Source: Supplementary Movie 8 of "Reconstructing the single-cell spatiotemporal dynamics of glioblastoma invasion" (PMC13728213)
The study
The authors build GlioTrace, software that detects and tracks single cells in time-lapse films of living brain slices carrying patient-derived glioblastoma, and uses a neural network and a hidden Markov model to assign each cell a shape class over time.

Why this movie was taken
It runs GlioTrace on films the authors did not make (Hansen and Hippenmeyer, 2024, STAR Protocols). No drug treatment is mentioned. The text given does not state the cell type, tissue or fluorescent markers; the first author-name reference suggests labelled cells in mouse brain, but this is unsure. Red need not mean vessels here, as it does in the paper's own films. Left panel: all channels overlaid. Middle panel: the channel used for detection and tracking, in grey. Dots mark detected cells, coloured by class at that time: branching cyan, diffuse (translocation) purple, junk (probably the crowded/outlier class) white, locomotion orange, perivascular pink, round blue. Right: running counts and percentages. The file seems to hold more than one clip: the opening view has no clock or scale; the closing view has a 50 µm bar and a clock in hours. Frame interval not stated.

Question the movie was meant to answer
How does GlioTrace detect, track and classify cells in a dataset from another laboratory?

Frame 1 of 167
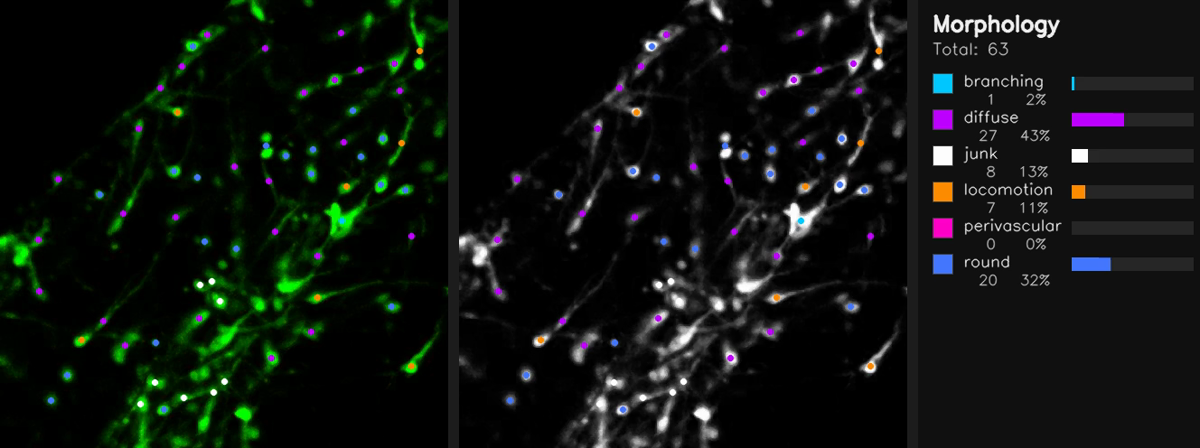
The system is a sparsely labelled population of cells in what is probably a living mouse brain slice; their identity is not stated, though many resemble migrating young neurons or glial progenitors. In other work, such cells extend a leading process along fibres or neighbours, anchor it by adhesion, then pull the nucleus forward with microtubule motors and actomyosin, so they advance in steps with pauses. Shape therefore hints at behaviour: a long polarised process suits directed travel, while rounding can mean pausing, division or ill health. The experiment asks whether shape classes learned on glioblastoma cells can describe these cells too.

At the start the population is already mixed and polarised. Many cells carry long, thin processes aligned obliquely, suggesting a shared scaffold or tissue axis, and they converge on a dense bundle where overlapping cells are often classed as junk. Of 63 detected cells, 27 are diffuse and 20 round, mostly compact bodies between the fibres, some perhaps with processes too faint or out of focus to see. Only seven are called locomotion, typically a bright soma with one dominant process, and one large multipolar cell is branching. None is perivascular, but no vessels are identifiable here. A single frame cannot show who is moving.

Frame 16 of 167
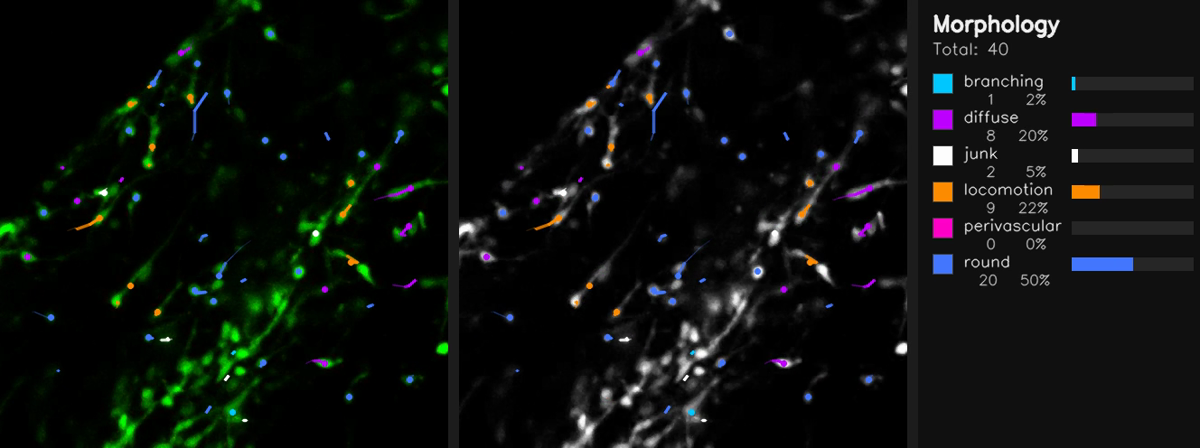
The labelled cells are now clearly migrating, while the crowded bundle keeps reorganising. The best example is the cell beside the bundle with one long process pointing away from it: its soma jumped along that process at the start, crept for a few frames, then sped up through the second half of the interval before it dimmed and was lost from view. This supports nuclear movement behind a leading process, probably driven by microtubule motors and actomyosin, though neither is visible. Its label went back and forth between locomotion and diffuse while it travelled, and it was called diffuse during its fastest run, so shape class and movement do not match one to one. Other polarised cells paused; one with a long process on the far side of the bundle held nearly still later in the interval.

Inside the bundle, curved, crossing cells gave way to more aligned strands, but overlap prevents following individuals. The branching label jumped between cells, so it records no stable multipolar state.

Detections fell from 63 to 40 as the whole field dimmed, which suggests fading or movement out of focus. Round calls went from 20 up to 25, down to 10 and back to 20, the last doubling within two frames, too abrupt for mass rounding.

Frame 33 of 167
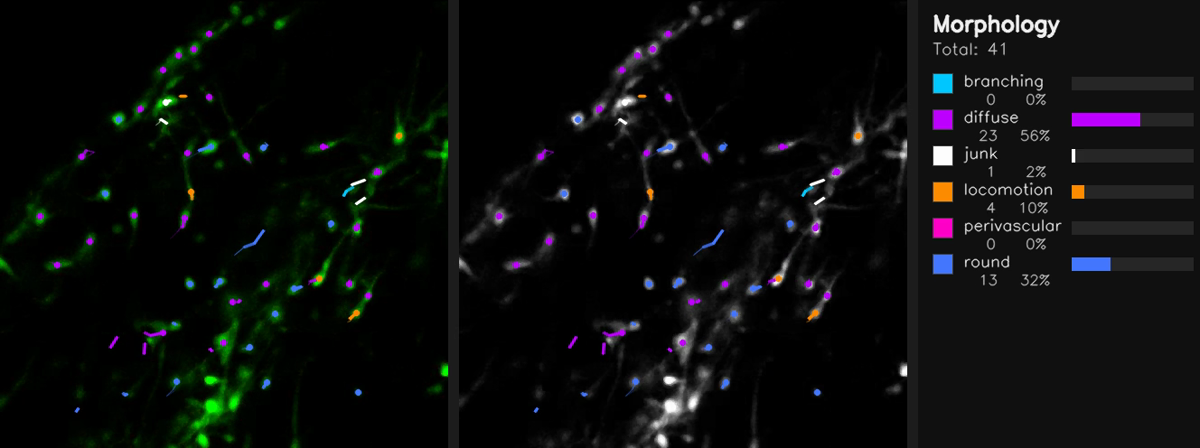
Individual cells keep migrating, and one now shows how such a cell may steer. The cell that had paused on the far side of the bundle set off along its leading process, moving fastest in the middle of the interval and then stopping almost completely. As it advanced, the process forked ahead of it into an upright arm, which reached the tail of a passing spindle cell, and a sideways arm. While the soma waited, the sideways arm thinned, shortened to a stub and vanished, leaving the soma aligned with the upright one. In migrating interneurons, leading-process branches are repeatedly extended and retracted to sense guidance cues and set the direction of travel (PMC7642122). That is a plausible explanation here, although cell identity is unproven.

A cell at the far end of the bundle instead held its soma almost still, with several processes fanned outward, yet became labelled locomotion.

The main bundle looks less crowded, probably through dispersal and focus changes. Diffuse calls rose from 8 to a peak of 30 and ended at 23, while locomotion swung between zero and seven. The forking cell shows one reason: its soma and its process were often marked as two cells of different classes.

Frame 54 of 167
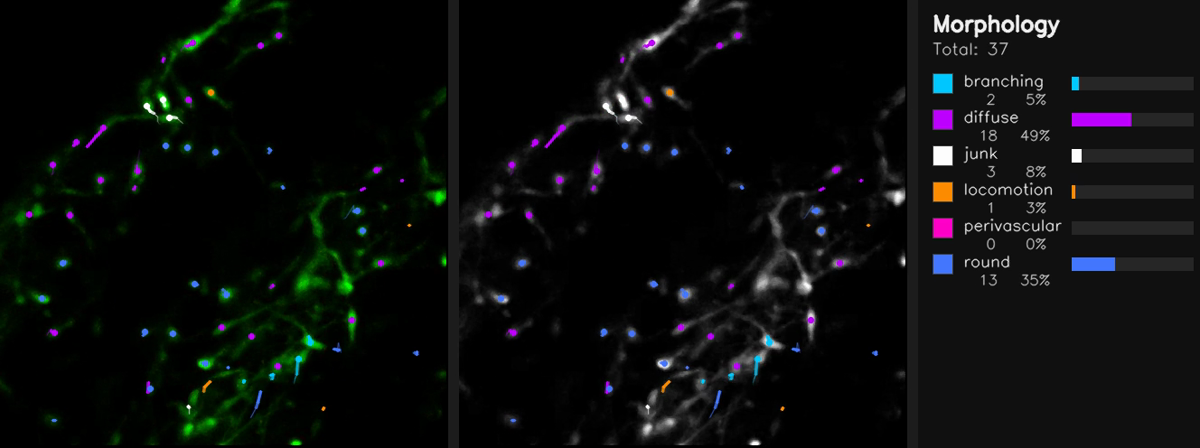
The forking cell has made its choice: its soma surged up the upright arm in three or four frames, the largest run it has made, then slowed just short of a chain of cells at the tissue's outer flank. There its process forked again, a short stub was lost, and the soma moved along the remaining arm into the chain. Keeping one arm and then pulling the soma into it is what branch selection predicts, though no guidance cue is visible.

The bundle is also sending cells outward along its long axis. A bright group appeared progressively farther along it, and by the end two large somata lie beneath long processes that reach ahead and fork. Overlap makes their exact identities uncertain, but two round cells beside the bundle stayed almost still throughout, so slice drift cannot explain the advance. Smaller spindle-shaped cells on the outer flank also moved away early on, and one was labelled round while still travelling.

The large advancing somata mostly carry no detection dot, perhaps because overlapping, branched bodies are hard to segment, so the fall in locomotion from four to one does not show that migration stopped. Round calls swung between 9 and 21 and ended where they began, at 13.

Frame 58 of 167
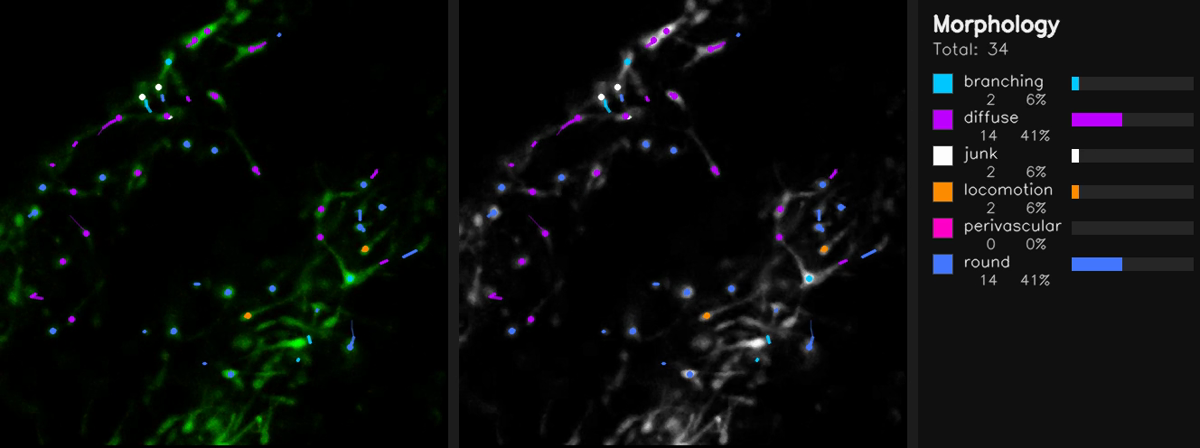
Migration out of the bundle continues, but the cells are in different phases of the stop-and-go cycle. One of the two large leading somata has parked: it hardly moves while holding two processes in a V, the outward-pointing one thickening. The upright arm runs into the body of another cell, so it may be a contact as well as a branch. The cell may be stalled between competing branches, though neither has yet won. Here the branching label fits its shape, but it appears in only two of the five frames and in the others the cell carries no mark at all. Its partner stretched, dimmed and was lost, probably by leaving focus.

Behind them, a smaller cell on the bundle's inner edge followed its long leading process in two large steps, then two small ones, while a round neighbour stayed fixed. It was called locomotion only as it slowed, so that class reports polarised shape more than speed. Traffic is not all one way: a spindle cell beside the parked soma slid away from it, then faded and was relabelled round.

Total detections dipped from 33 to 25 and recovered to 34 within two frames, so this reflects detection, not cell loss.

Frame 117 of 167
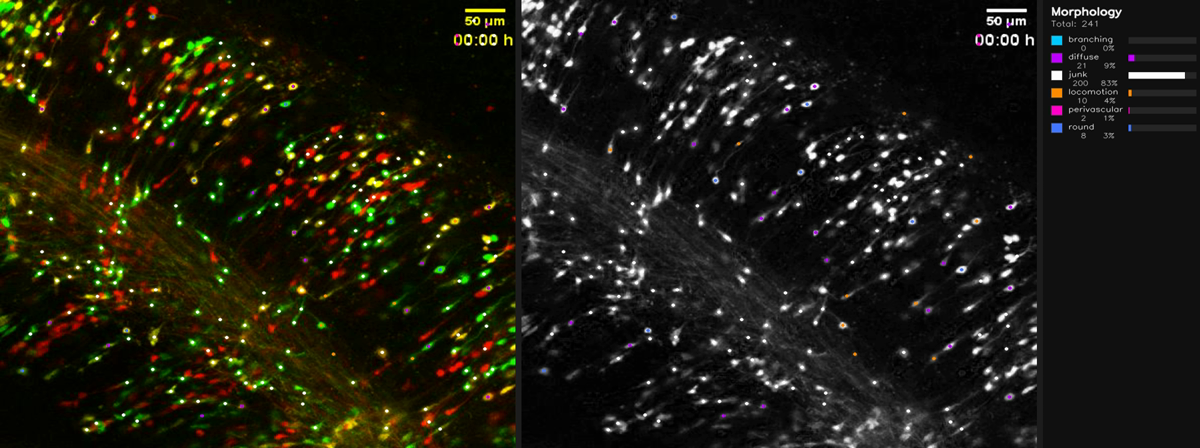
The first tissue shows nothing new before the scene changes: frames 59 to 116 replay the opening clip exactly, so the crowded bundle and its 63 detections seem to return without any cell having gone back. A different piece of tissue then begins, with its clock at 00:00 h, so the jump from 34 to 241 detections is a new clip and not proliferation.

The layout resembles developing cortex: a thick band of fine fibres, probably axons in the intermediate zone, crosses the tissue, and spindle-shaped cells lie on both sides, mostly aligned across it toward the dark outer edge. Beyond the band, many pack into a dense zone, probably the cortical plate, and near the outer edge several somata line up in single file, as if sharing one radial fibre. In other work, newborn projection neurons climb radial glia this way, but no movement can be judged yet.

Cells carry either of two markers or both, which fits the MADM mosaic labelling, with GFP and tdTomato in Emx1-lineage mouse cortex, that the source laboratory describes for these films (PMC10797208).

GlioTrace calls 200 cells (83%) junk, probably because crowding hides single-cell outlines. The two perivascular calls lack any identifiable vessel.

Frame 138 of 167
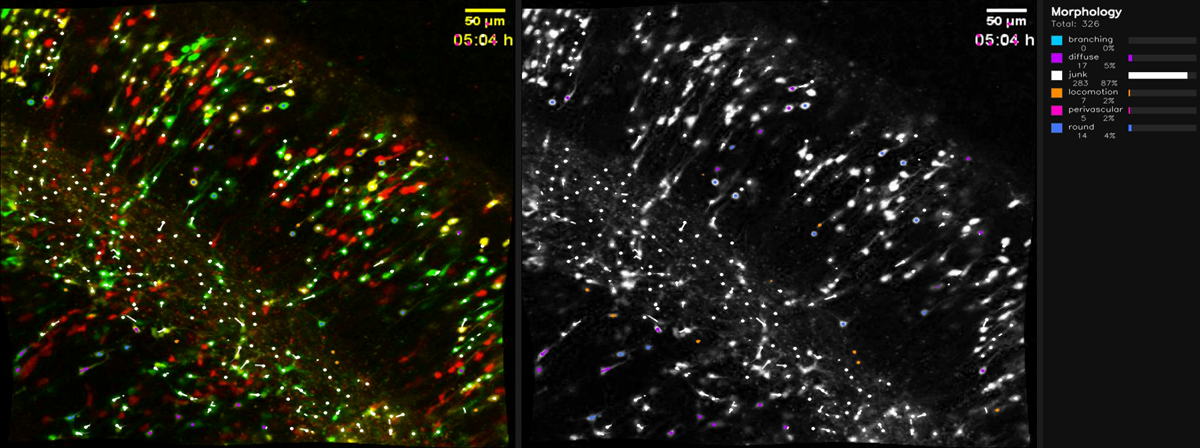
Young neurons, as they appear to be, continue to move outward, but out of step. In the sparse zone between the fibre band and the dense outer zone, a spindle cell travelled up behind its leading process, fastest in the first hour and then slowly. Traffic beyond the band runs one way: of about 160 signals that could be followed there, 31 moved more than 10 µm outward and none moved that far inward. A bright round cell among them stayed within 2 µm, so drift cannot explain the advance; the tissue's bent margins suggest the film has also been drift-corrected. On the deep side many signals shifted inward instead, where local tissue creep is possible. Another stationary cell changed label from diffuse to round.

The band lost its continuous strands and became speckled, mostly within the first three hours. Its axons may be beading or fragmenting after slicing or imaging stress; a focal shift in the deforming slice could look similar.

Detections rose from 241 to 326, and junk supplied 83 of the 85 added, many of them on this band. They are probably fibre fragments or texture, not new cells, so junk reflects more than the crowding proposed earlier. One spot there, mostly called locomotion, stays fixed.

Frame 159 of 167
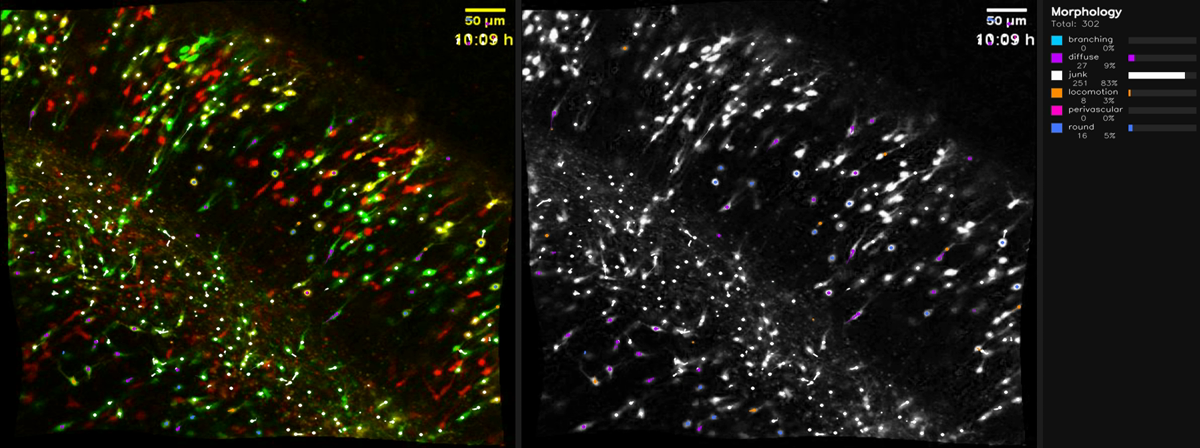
Young neurons, as they appear to be, are still climbing out of the fibre band at different speeds. A spindle cell in the sparse zone slid behind its long leading process for about 110 µm in five hours, reaching some 35 µm/h around 07:30 and falling to about 6-12 µm/h as it neared the dense outer zone. Its mean of 22 µm/h is high beside slice averages of 5-7 µm/h that include pauses (PMC3904877), and slowing there fits the sharp drop in speed described for control neurons at the border with the cortical plate (PMC10939316).

A neighbour nearer the band stayed almost still until about 06:46, then crept some 20 µm in the same direction. A third cell, farther along the band, stepped forward before 06:46, then slowed as it reached an outer cluster; another left the band below it, with its largest step last. A round cell among these movers never shifted, so the cells themselves are travelling. Unequal pauses suggest that each cell times its own nuclear pulls and adhesion release, though neither is visible.

Diffuse calls swung between 17 and 28 and locomotion between 7 and 17, with no lasting trend. The band stays speckled, but total detections no longer climb, which argues against ongoing fragmentation of its fibres.

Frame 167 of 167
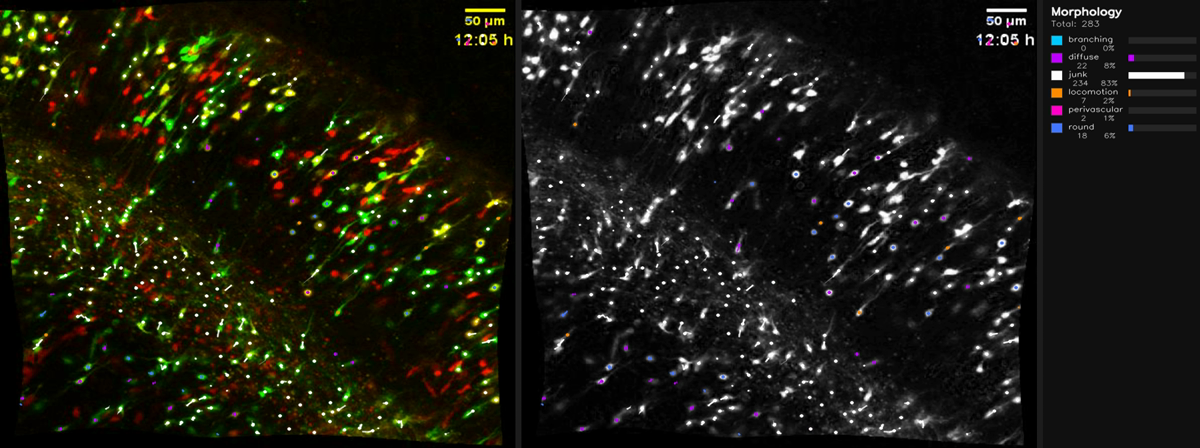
The young neurons, as they appear to be, are still migrating outward in bursts, each on its own timetable. Near the dense outer zone, a spindle cell with a trailing process covered about 28 µm in two hours, fastest between about 10:20 and 10:52 and almost stopped by the end. A second spindle cell just deeper hardly moved until 11:07, then advanced about 20 µm in the last hour with its largest step at once. A third, deeper still, kept a long outward process but moved less than 5 µm. Another cell is edging out of the fibre band, its outward process clearer by the end. This pattern suits build-up and release of nuclear traction.

The bright, double-labelled round cell that had stayed fixed beside these movers vanished between 11:36 and 11:50. It had not faded beforehand; sudden lysis or abrupt displacement from the focal volume could explain this, and GlioTrace left a round mark on the empty spot.

The slow neighbour near the band alternated between diffuse and locomotion while barely advancing. Diffuse calls fell from 27 to 10 and recovered to 22, while locomotion rose briefly to 14, so neither marks a lasting change of state. The band remains speckled without gaining detections.

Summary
Polarised, labelled cells, probably young neurons in living mouse brain slices, migrate by extending a leading process and then moving the soma along it in bursts separated by pauses. Microtubule motors, actomyosin and adhesion release probably drive this cycle, but none is visible.

In the first clip, which has no clock (frames 1 to 58, replayed unchanged in frames 59 to 116), cells left a dense bundle along its long axis. One soma advanced until its process forked; one arm withdrew (by frame 33) and the soma then surged up the other toward a chain of cells at the tissue's flank (frames 33 to 36). A large forked cell later parked (frame 58), while round neighbours stayed fixed. The identity of these single-marker cells is open.

The second clip (00:00 to 12:05 h, frames 117 to 167) fits embryonic cortex with two-marker MADM labelling (PMC10797208). Beyond a fibre band, cells moved outward only, each on its own schedule: one covered about 110 µm in five hours, slowing as it neared the crowded outer zone, another about 28 µm in two, and others barely moved. The band turned from continuous strands to speckle, mostly within three hours, and stayed so.

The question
The movie answers this partly. GlioTrace detects and classifies isolated cells in both clips, and some labels fit their shapes, such as the forked cell called branching (frame 58), though only in two of five frames. Labels follow shape more than behaviour: one travelling cell flipped between locomotion and diffuse (by frame 16), another was called locomotion only as it slowed (frame 58). Counts are not cell numbers: one cell's soma and process were marked separately (frames 24 to 33), large advancing somata went mostly undetected (frame 54), and a mark stayed after a cell vanished (frame 166). In the second clip junk took 83% of calls at 00:00, 87% at 05:04 and 83% at 12:05, many on fibre texture. Perivascular calls had no identifiable vessel. Without cell identities or manual tracks, accuracy cannot be measured.

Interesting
First, the forked leading process seems to steer the cell: one arm withdrew while the soma waited, and the soma then ran into the other. This resembles branch selection in migrating interneurons (PMC7642122). I am confident of the sequence but less so of the mechanism, since the kept arm also touched a neighbouring cell. Faster imaging with centrosome and nuclear markers, plus laser cutting of one arm, would test it.

Second, neighbouring cells in the second clip moved and paused independently, one nearly still until about 06:46 while another ran past it. This suggests cell-intrinsic timing or different local contacts. I am fairly sure of the asynchrony. With MADM-labelled cells of known genotype, comparing pauses by marker could reveal genotype effects, alongside labelled radial fibres and myosin II inhibition.

Third, the fibre band became speckled within about three hours, then stabilised. Early axon beading after slicing is possible, but a focal shift could look the same, so my confidence is low. Z-stacks with a membrane axon label and calcium imaging, at reduced light dose, would separate them.

